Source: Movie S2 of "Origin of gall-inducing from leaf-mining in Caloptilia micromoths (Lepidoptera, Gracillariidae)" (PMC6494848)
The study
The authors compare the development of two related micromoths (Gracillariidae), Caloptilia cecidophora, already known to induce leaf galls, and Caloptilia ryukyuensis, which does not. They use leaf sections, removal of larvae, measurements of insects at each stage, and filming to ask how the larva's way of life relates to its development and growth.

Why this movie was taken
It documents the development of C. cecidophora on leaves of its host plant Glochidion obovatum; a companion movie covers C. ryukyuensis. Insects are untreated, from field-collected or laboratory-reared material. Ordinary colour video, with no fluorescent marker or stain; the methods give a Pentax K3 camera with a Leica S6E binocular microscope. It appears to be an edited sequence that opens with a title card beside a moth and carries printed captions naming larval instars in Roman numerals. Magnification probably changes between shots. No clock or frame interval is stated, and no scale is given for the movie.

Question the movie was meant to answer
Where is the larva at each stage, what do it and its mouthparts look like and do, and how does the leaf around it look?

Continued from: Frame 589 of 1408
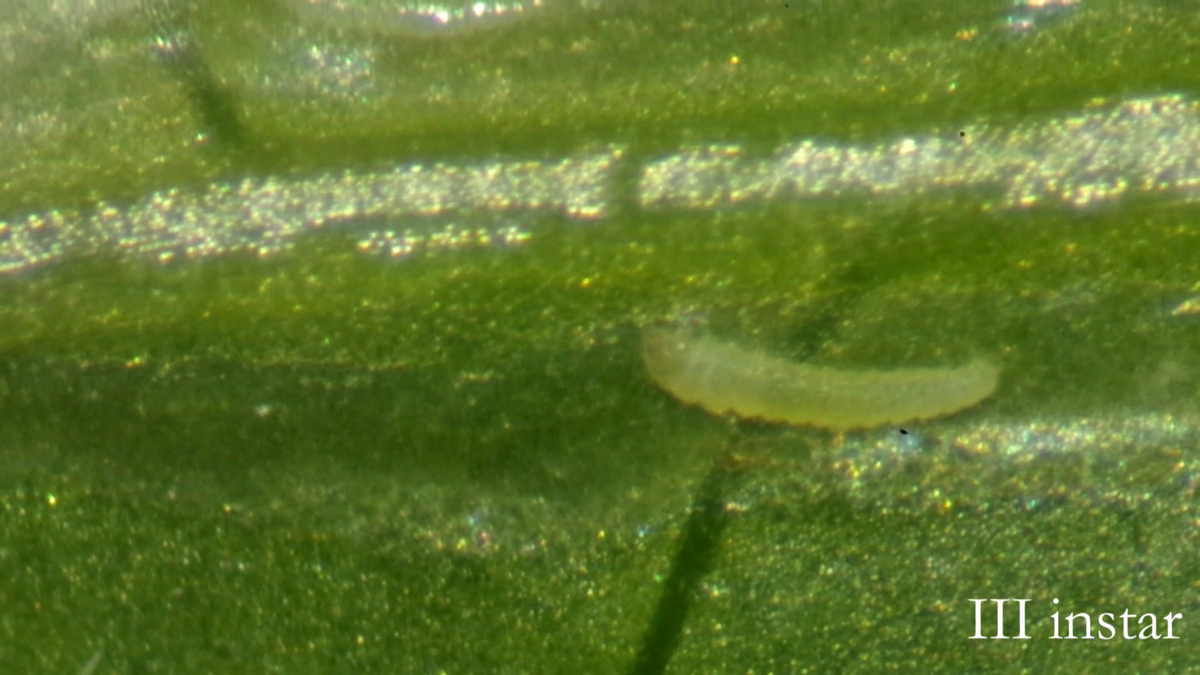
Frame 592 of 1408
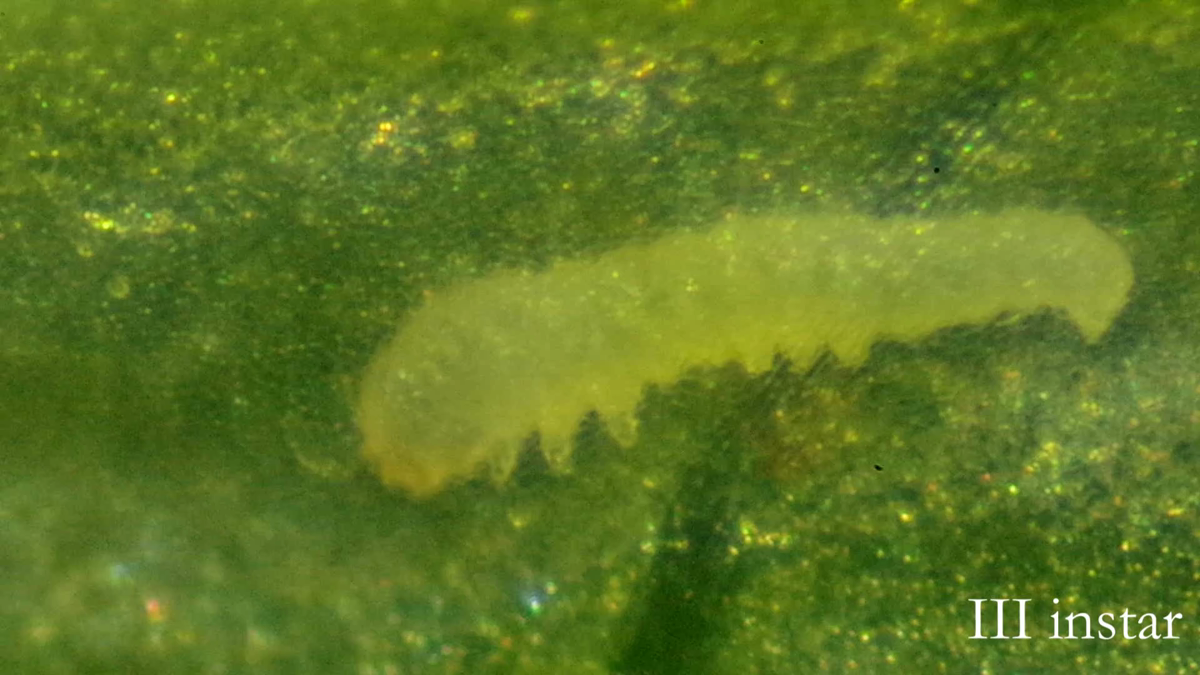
The third-instar larva now has a caterpillar-like body plan, quite unlike the flat, legless-looking miner of the second instar. In this closer view it lies on its side, with three tapered thoracic legs behind the brownish head, small mid-abdominal projections that are probably prolegs, and a larger anal proleg. The "scalloped segment edge" I described earlier is therefore at least partly its underside.

The same dark side vein and brownish patch lie beside it, so this is probably the same animal. Across the cut its front end has gone from tilting toward the thick vein to curling down toward its belly. Bending muscles working against the fluid-filled trunk could do this, but the movement itself is not shown.

In other gracillariids, legs and a rounder head accompany the switch from drinking cells to chewing tissue. That switch is plausible here, though the mandibles remain unresolved. The legs hang with space around them, so the chamber is roomier than a tight mine, but gall growth is still unproven.

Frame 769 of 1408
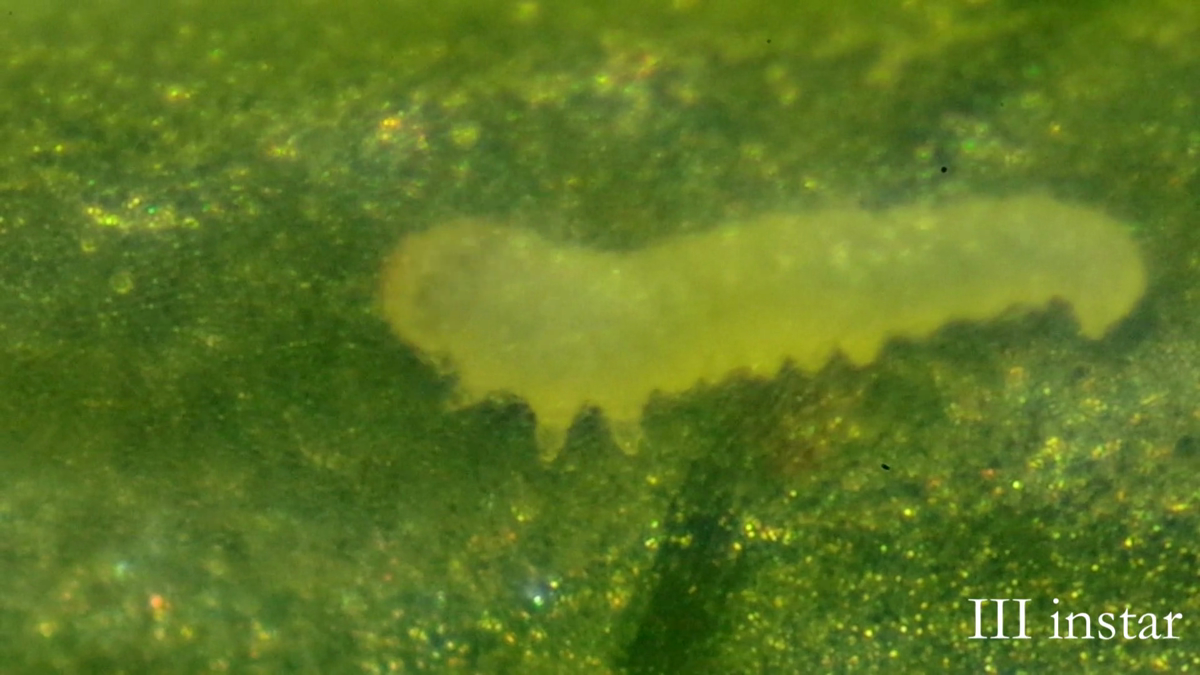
The third-instar larva sweeps its head and thorax through a wide arc while holding its rear in place, so the bending I could only infer across the cut is now seen directly. The head first curls further toward the belly side, then swings up toward the back, returns, stays low for a while, then rises a second time and begins to descend. Each lift folds the back just behind the thorax and spreads the thoracic legs, while the abdominal and anal prolegs barely shift among the leaf landmarks.

Probably the dorsal muscles shorten and the ventral ones relax around the fluid-filled body, with the prolegs as anchor. At the top of each lift the leaf surface just beyond the head glints, and it dulls again as the head withdraws, while surface farther away does not change. The head therefore seems to press against a thin covering and tilt it, which argues that the mine roof is still in place over the larva.

A mobile head could reach more of the chamber wall for chewing, but laying silk on the roof, searching for a foothold or reacting to the lamp would look similar. No jaw stroke or loss of leaf cells is visible, and gall growth remains unshown.

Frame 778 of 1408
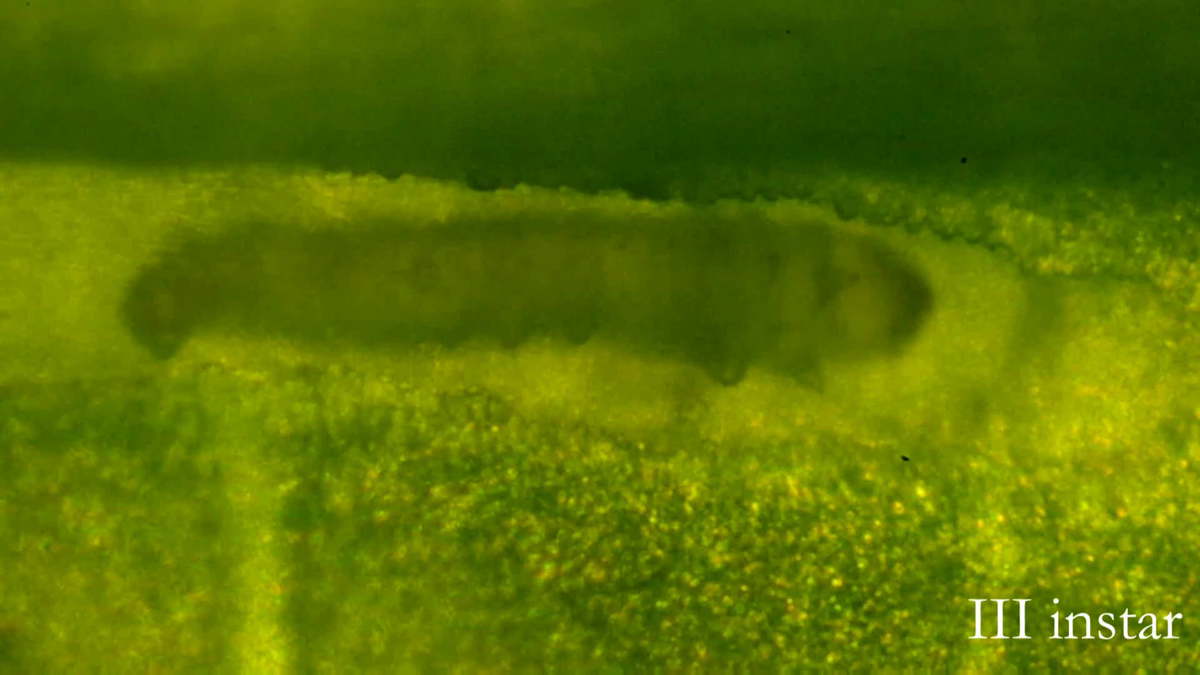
The third-instar larva finishes its last sweep by lowering its head toward the belly side, with its rear still braced. A cut then shows a third instar, perhaps another individual, lit through the leaf and lying almost straight beside the thick vein. Its legs mark the front end, and its blurred silhouette suggests it lies under or within tissue rather than on the surface.

The leaf around the larva passes more light than the granular green blade, so this strip has probably lost chloroplast-rich cells to feeding. Its ragged edge along the vein, uneven at roughly the scale of single cells or small groups, fits tissue removed piecemeal, and the clear zone continues past the head to a rounded end. This favours a mined cavity over the thickened strip I considered earlier. Pale, newly divided gall cells could also transmit light, however, so an early gall is not excluded. Neither jaws nor the act of feeding is resolved here.

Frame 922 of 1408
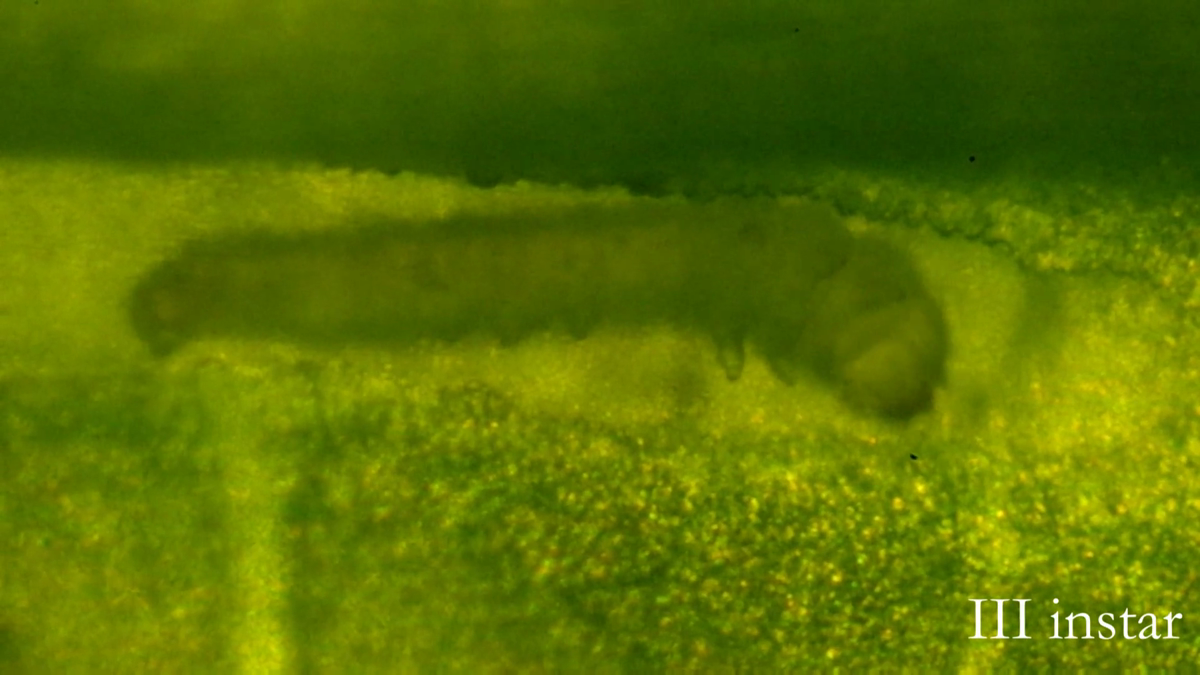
The third-instar larva swings its head back and forth across the clear strip again and again, while its tail end stays braced and its abdomen barely shifts. It begins near the thick vein and dips toward the belly side four times. Between dips it rises three times: up beside the thick vein, then forward until its dark front meets or nearly meets the ragged border there, then only part way. It ends curled down toward the granular green tissue. The thorax bends with each swing, and thoracic legs stand free below, so body-wall muscles are probably shortening alternately on back and belly against a braced, fluid-filled trunk.

These swings stay within the clear strip and do not visibly push its borders, which strengthens the reading of an open cavity, though its roof is not visible. The reach takes the mouthparts to both margins, as wall-grazing would require. Repeated crossing from side to side is also how a larva would lay silk over a mine, and this species is reported to make a tentiform mine in this instar (PMC12895181), so spinning is at least as plausible. No thread or jaw stroke is resolved, and the ragged edge keeps its outline, so no bite is shown. Whether cells lining the cavity are proliferating remains open.

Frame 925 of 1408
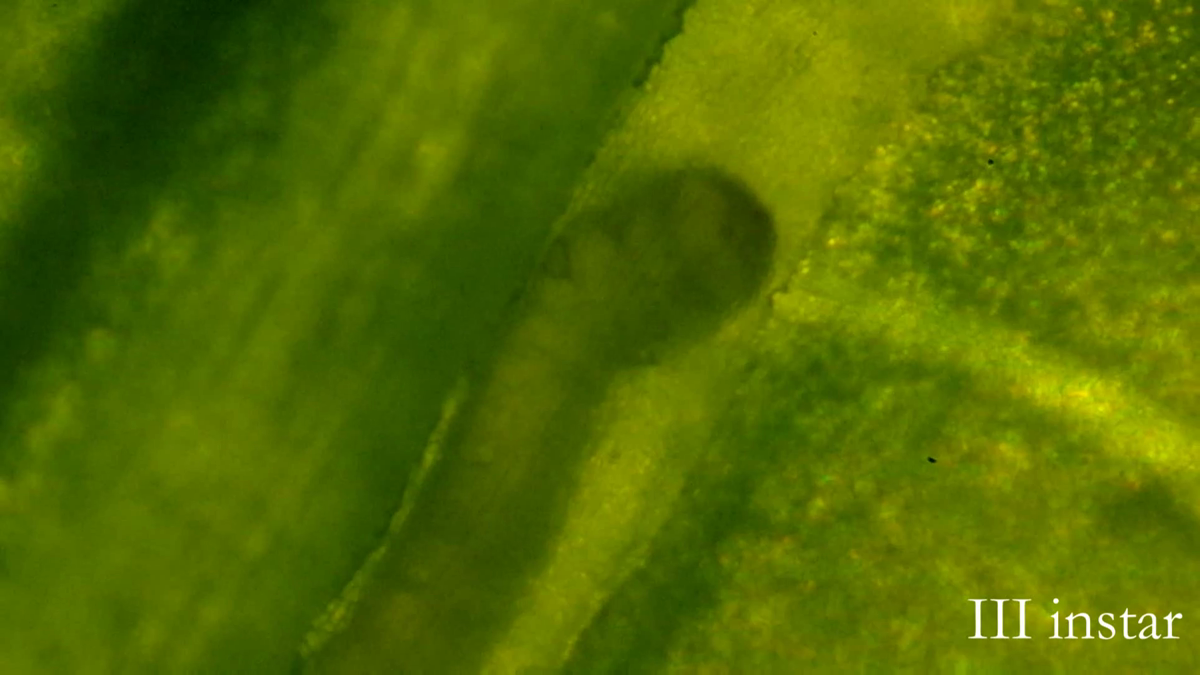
The third-instar larva lies lengthwise in a clear strip beside the thick vein again, but a cut has moved to a closer, turned view, so its new pose is not a movement we saw. The broad, dark, rounded end is probably the head and front thorax, bent away from the thick vein toward the point where a side vein meets the strip. Small bumps on the vein side behind it may be thoracic legs; if so, the larva is bending toward its back, as in the earlier sweeps.

The clear strip extends well beyond the head and is wider than the body there, so the larva has room to turn. The side vein's bright course fades at the strip's edge, beside a small jagged notch. Chewing of green tissue up to the vein could make this edge, but so could tearing or the depth of focus. No bite or jaw is resolved, and the clear tissue could still include proliferating gall cells.

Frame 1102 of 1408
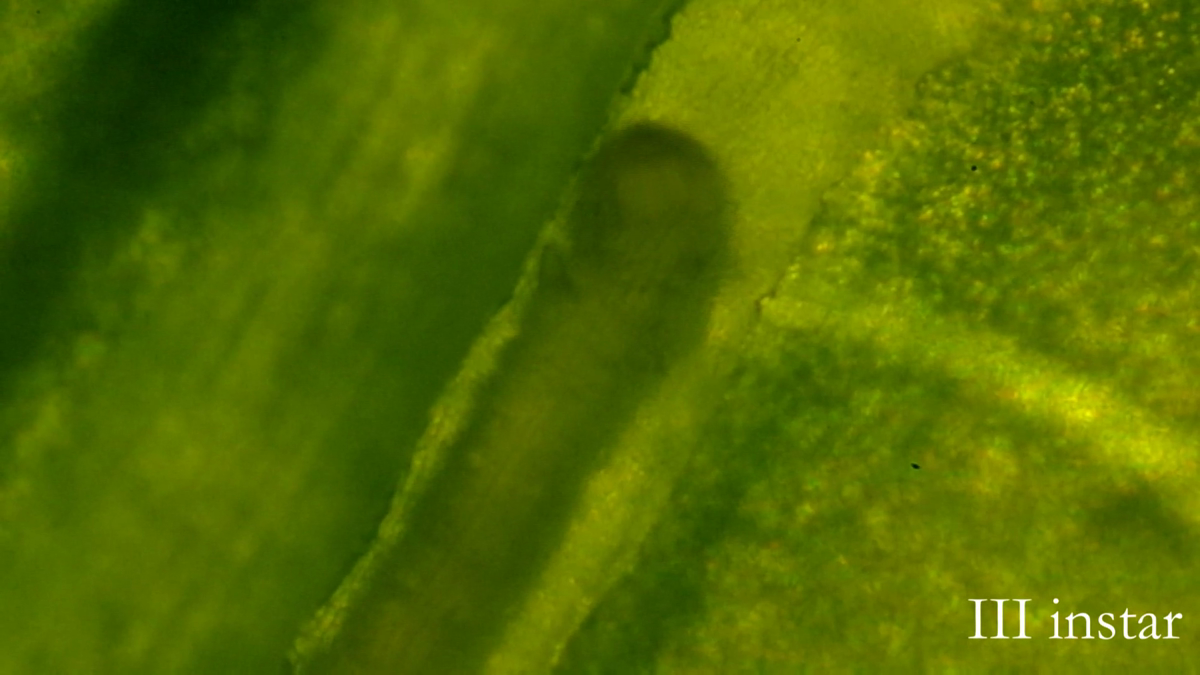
The third-instar larva brings its head to the green margin beside the side vein repeatedly, in a regular rhythm. Its dark front, probably hardened mouthparts, swings to or almost to the margin near the vein junction five times. It pauses there briefly each time and draws back before the next visit, with some 24 to 31 frames from one visit to the next. The withdrawals become deeper toward the end. The head then straightens toward the thick vein, makes one shorter approach that stops clear of the margin, and straightens again.

Such dabbing could be grazing of wall cells or fixing silk first to one side and then to the other, and the movie cannot separate them. The head turns back at the same place on each visit, and the margin and its notch keep their outline, so no measurable tissue is removed.

When the larva straightens, its trunk moves away from the thick-vein border too, uncovering a clear strip where a leg-like projection stands out. If this is a thoracic leg, the earlier bend was toward the back, and its release probably reflects relaxing dorsal muscles. The uncovered clearance strengthens the case for an open cavity, while the unchanged walls leave gall growth unresolved.

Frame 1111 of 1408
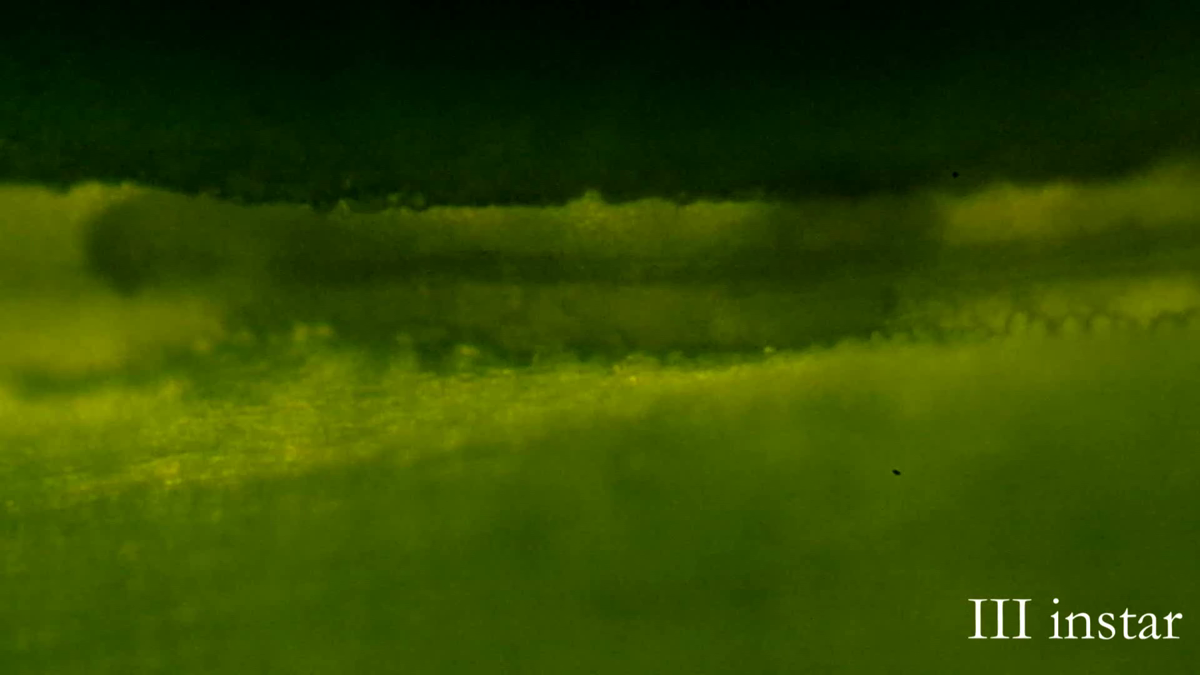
The third-instar larva first makes one small adjustment, drawing its head back slightly and tilting it while the cavity margin and notch stay fixed. This looks like a minor bend of the thorax, not a bite.

After a cut, a third instar, perhaps another individual, lies lengthwise in a narrow clear strip bordered by fibrous tissue, probably a vein. The strip continues beyond both ends of the dark body, so the larva again seems to occupy a long cavity rather than fit tightly in tissue. One end is small and rounded, the other a broad dark block. Legs and jaws are unresolved, so I cannot say which is the head.

Both walls now show a fringe of rounded, cell-sized bumps facing the larva. These are probably intact cells bulging into the space: they could be mesophyll exposed by feeding, or callus-like cells enlarging and dividing as a gall begins. A dark line along the strip extends past the body, so it is probably not only the gut; a fold in the roof is possible.

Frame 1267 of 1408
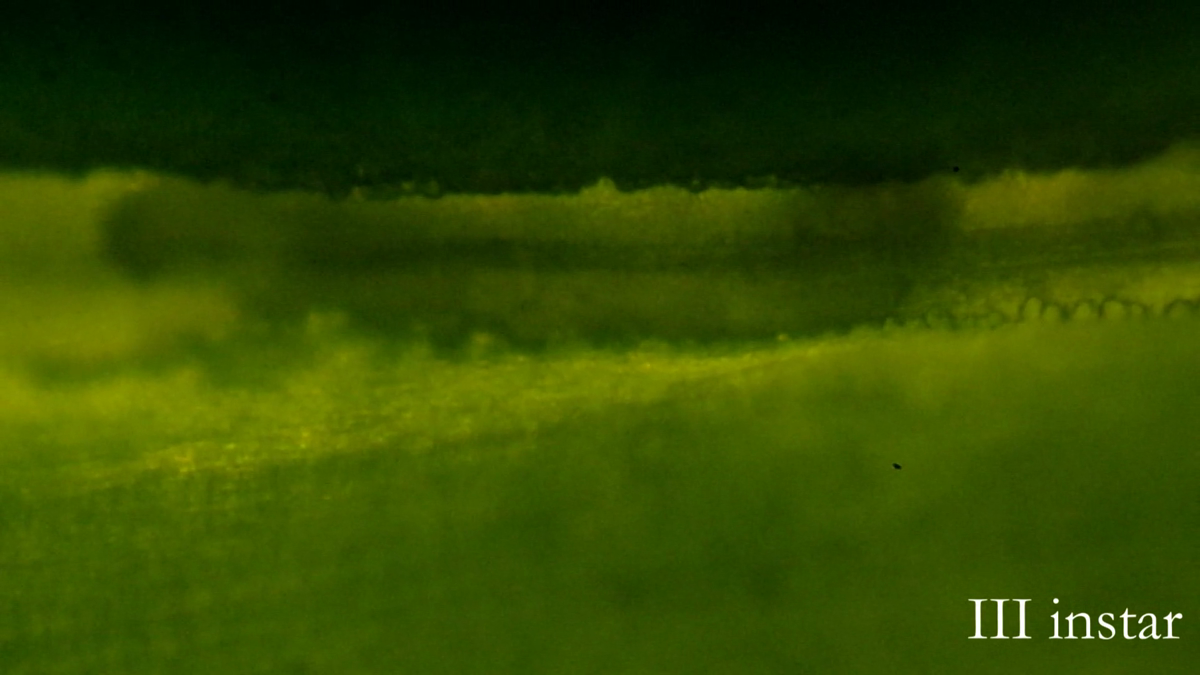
The third-instar larva is active at one end only: the broad, dark end bobs in place, while the body keeps its position in the cavity. The edge of this end darkens and clears repeatedly, about every 20 to 25 frames, while the small rounded end varies much less and the leaf beyond stays steady. A rhythm of this kind suggests that the dark end is the head and front thorax, working while the rear stays braced. Feeding, silk-laying or probing are all possible, since no jaw, thread or bite is resolved.

The wall cells beyond the dark end form a row of separate, rounded domes facing the space, sharper as the focus shifts. Such smooth outlines suggest intact, turgid cells rather than torn remnants. In this species the third-instar mine is reported to stimulate proliferation of plant tissue (PMC12895181), which makes callus a reasonable reading here. Mesophyll exposed by feeding could still look the same, and no cell visibly swells or divides. The dark line beyond the body stays fixed to the leaf, supporting a plant feature or roof fold there.

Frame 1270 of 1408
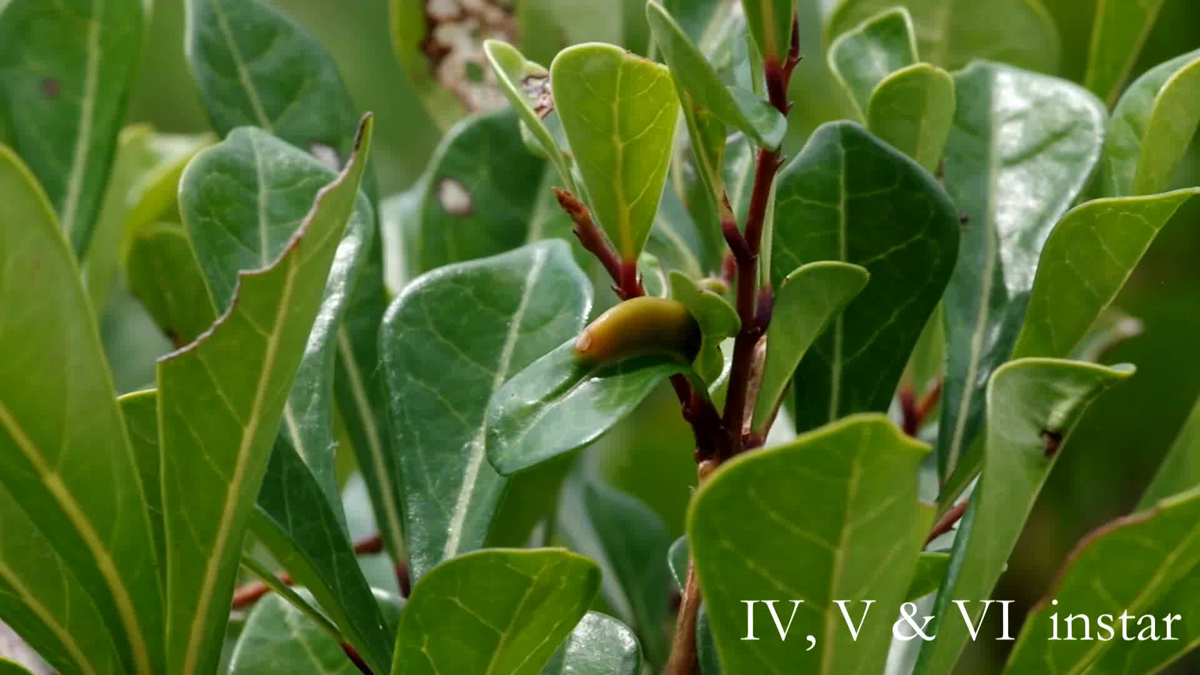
The leaf has now formed a gall, the first unmistakable one in the film, and the caption assigns the fourth to sixth instars to this stage. A cut skips the whole build-up, and this is probably a different leaf. The gall is a smooth, swollen capsule on one small leaf near its attachment to the stem, while the rest of that blade stays thin, flat and green. So the growth response is local, as expected if leaf cells divide and enlarge around one larva. Other work reports that gall induction in this species begins in the third instar, in a tentiform mine (PMC12895181), so the capsule probably grew from a cavity like the ones just shown.

The larva is presumably enclosed, but neither it nor its feeding is visible. The gall's brownish surface probably reflects less chlorophyll or added pigment; photosynthesis genes are known to be less active in these galls (PMC6812778). A small, pale, ringed spot sits at its blade-side end. In two related gallers on Glochidion the larva prepares the adult's exit just before pupation, leaving only a circular membrane of epidermal cuticle at one end of the gall (PMC12895181), so an exit window is the most likely reading, though a scar is possible. Chewed margins on other leaves cannot be assigned to this moth.

